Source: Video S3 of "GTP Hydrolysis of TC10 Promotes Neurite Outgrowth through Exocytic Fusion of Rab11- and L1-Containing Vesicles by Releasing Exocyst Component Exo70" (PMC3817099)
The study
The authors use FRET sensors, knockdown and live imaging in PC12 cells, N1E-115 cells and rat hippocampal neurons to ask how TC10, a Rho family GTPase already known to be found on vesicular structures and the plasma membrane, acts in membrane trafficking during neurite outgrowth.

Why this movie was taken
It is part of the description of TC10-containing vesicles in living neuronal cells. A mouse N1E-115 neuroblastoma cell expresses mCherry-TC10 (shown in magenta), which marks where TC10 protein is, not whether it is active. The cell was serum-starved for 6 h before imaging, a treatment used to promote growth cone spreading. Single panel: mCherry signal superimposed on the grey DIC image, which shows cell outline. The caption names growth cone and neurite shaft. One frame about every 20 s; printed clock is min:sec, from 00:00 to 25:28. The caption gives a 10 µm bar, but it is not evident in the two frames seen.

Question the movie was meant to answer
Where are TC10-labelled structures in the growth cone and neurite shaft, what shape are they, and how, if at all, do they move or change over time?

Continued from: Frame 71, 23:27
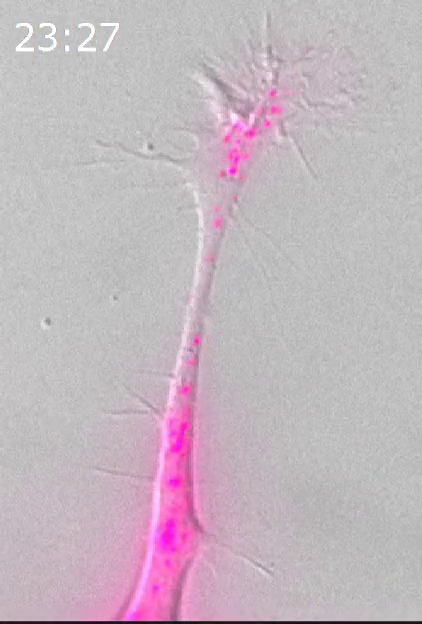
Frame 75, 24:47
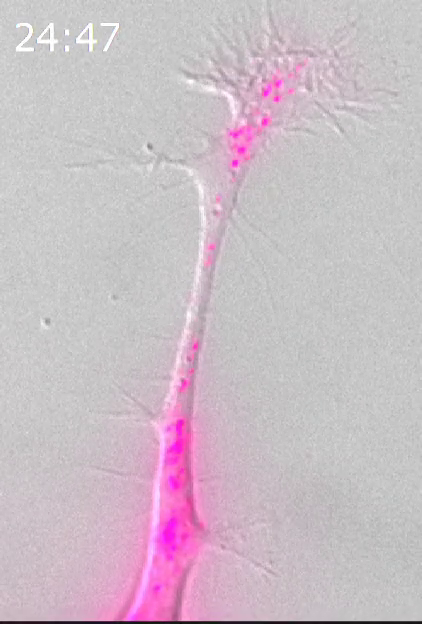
The growth cone pushes TC10 vesicles out of its distal cluster into the spreading ribbed fan. Through 24:07, vesicles at the cluster's front crowd into an almost continuous oblique row. By 24:27 that row breaks up, and an elongated part appears to continue tipward, leaving a sparser stretch between the advancing group and the rear cluster, which barely moves. This favours outward transport of selected vesicles over a forward shift of the whole centre. Smaller puncta line up farther among the ribs, probably on microtubules extending into the fan, although filopodia still lack clear puncta.

Meanwhile, the thick ruffle ridges flatten into a smooth concave edge as ribs and filopodia spread on both sides, consistent with actin remodelling into a broader protrusion.

In the neck, the two foremost vesicles hold position after 24:27 while the two behind slip shaftward. The tipward feeding noted earlier was therefore not sustained; bidirectional transport with tethering still fits, though individual identities are uncertain around 24:07.

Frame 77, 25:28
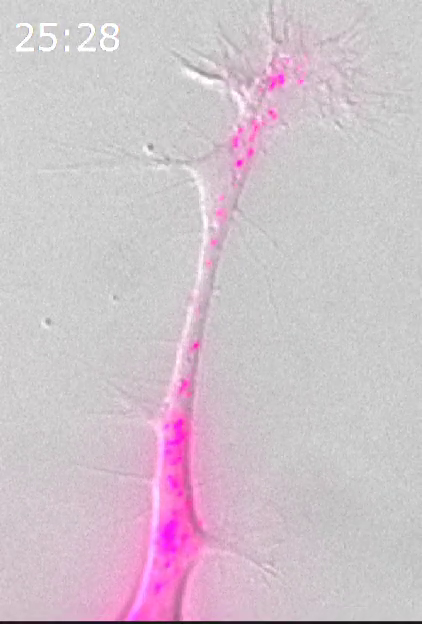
The growth cone loosens its rear TC10 cluster while vesicles farther forward creep tipward. By 25:28 the cluster lies in two roughly parallel rows, as if on separate microtubules, yet its rearmost bright punctum barely moves. The vesicle leading the cluster edges forward, and the group among the ribs advances slightly, then crowds into an elongated patch. Again, vesicles are sorted individually, with no clear fusion.

In the neck, an extra faint punctum appears just behind the cluster at 25:08, perhaps dropping back from it. By 25:28 a blurred patch lies shaftward, but which vesicles formed it is unclear. Behind it, a pair separates slightly. Deeper in the shaft, small puncta draw up to a nearly parked vesicle.

The ruffle's smooth concave edge breaks into coarse ribs, probably through actin remodelling, so the smooth shape was transient. As the movie ends, TC10 occupies mainly mobile, often paused vesicles along the shaft and central cone, reaching the inner ribs but not clearly the filopodia. Neither TC10 activity nor exocytosis can be judged here.

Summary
The neurite builds new shaft behind an advancing growth cone, while TC10-positive vesicles move along its core. At 00:00, TC10 puncta run through a broad, thin cone from the shaft mouth to a distal cluster. By 07:25 more have gathered behind the tip, and filopodia on one flank of the shaft mouth have gone. From about 09:25 a thick edge forms along one side of mid-cone, and by 11:46 the cone's base is clearly drawn inward. By 12:26 it forms a neck, by 17:46 a slim shaft with a compact TC10 cluster ahead, and by 25:28 a longer neurite whose cone has advanced toward one side. Microtubule bundling and actomyosin tension probably drive this narrowing.

Throughout, some vesicles pause while neighbours move tipward or shaftward, so kinesin and dynein transport with intermittent tethering fits better than bulk flow alone. Clusters repeatedly crowd and loosen without clear fusion. Late in the movie, vesicles extend into the ribbed fan, probably along microtubules. Membrane delivery for growth is plausible, but exocytosis, TC10 activity and TC10's requirement are not shown.

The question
The movie answers this partly. Location is clear: TC10 labels many discrete structures in the shaft and central cone, and later the inner ribs, but not clearly the filopodia (00:00, 17:46, 25:28). Only rare, faint puncta lie out in the flat lamella (03:24, 07:25). A faint diffuse pool could be membrane or cytosol. In the companion Video S4, many TC10 puncta coincide with Rab11, so some are probably recycling endosomes.

Most structures are round. Elongated ones occur, but several resolved into separate puncta (05:25, 17:06). The streak at 09:25-09:45 broke into dots, so tubules remain possible but unproven.

Movement is bidirectional and stop-and-go, best seen at 02:24-02:44 (tipward), 04:24-04:44 (neighbours parting) and 20:27-21:07 (a shaftward run beside a parked vesicle). Sampling every 20 s leaves identities, speeds, fusion and fission uncertain.

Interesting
1. TC10 vesicles lie on the side toward which the cone later advances: near the ruffle at 12:26, among the ribs at 17:46, and in the fan at 25:28. They could promote turning or merely follow microtubules. The association is moderately certain, the cause unknown. Local photoactivation of TC10 or its inhibition, with microtubules labelled, could test this.

2. The old shaft stays thick and crowded with TC10 vesicles, ending in a step near its 07:25 mouth, while the newer shaft is thin and sparsely loaded (17:46, 25:28). The step is clear; whether it slows traffic is a guess, since thickness also raises signal. Fast volumetric imaging with a cytosolic volume marker could compare vesicle density, dwell and passage across it.

3. A lateral process on the old shaft outlasts the filopodia beside it, which are gone by 07:25, and its base is broad at 25:28, with TC10 signal beside it. This may be an early branch or a lingering adhesion. Confidence is low, because out-of-focus light is strong there. Longer imaging with microtubule and adhesion markers would distinguish them.

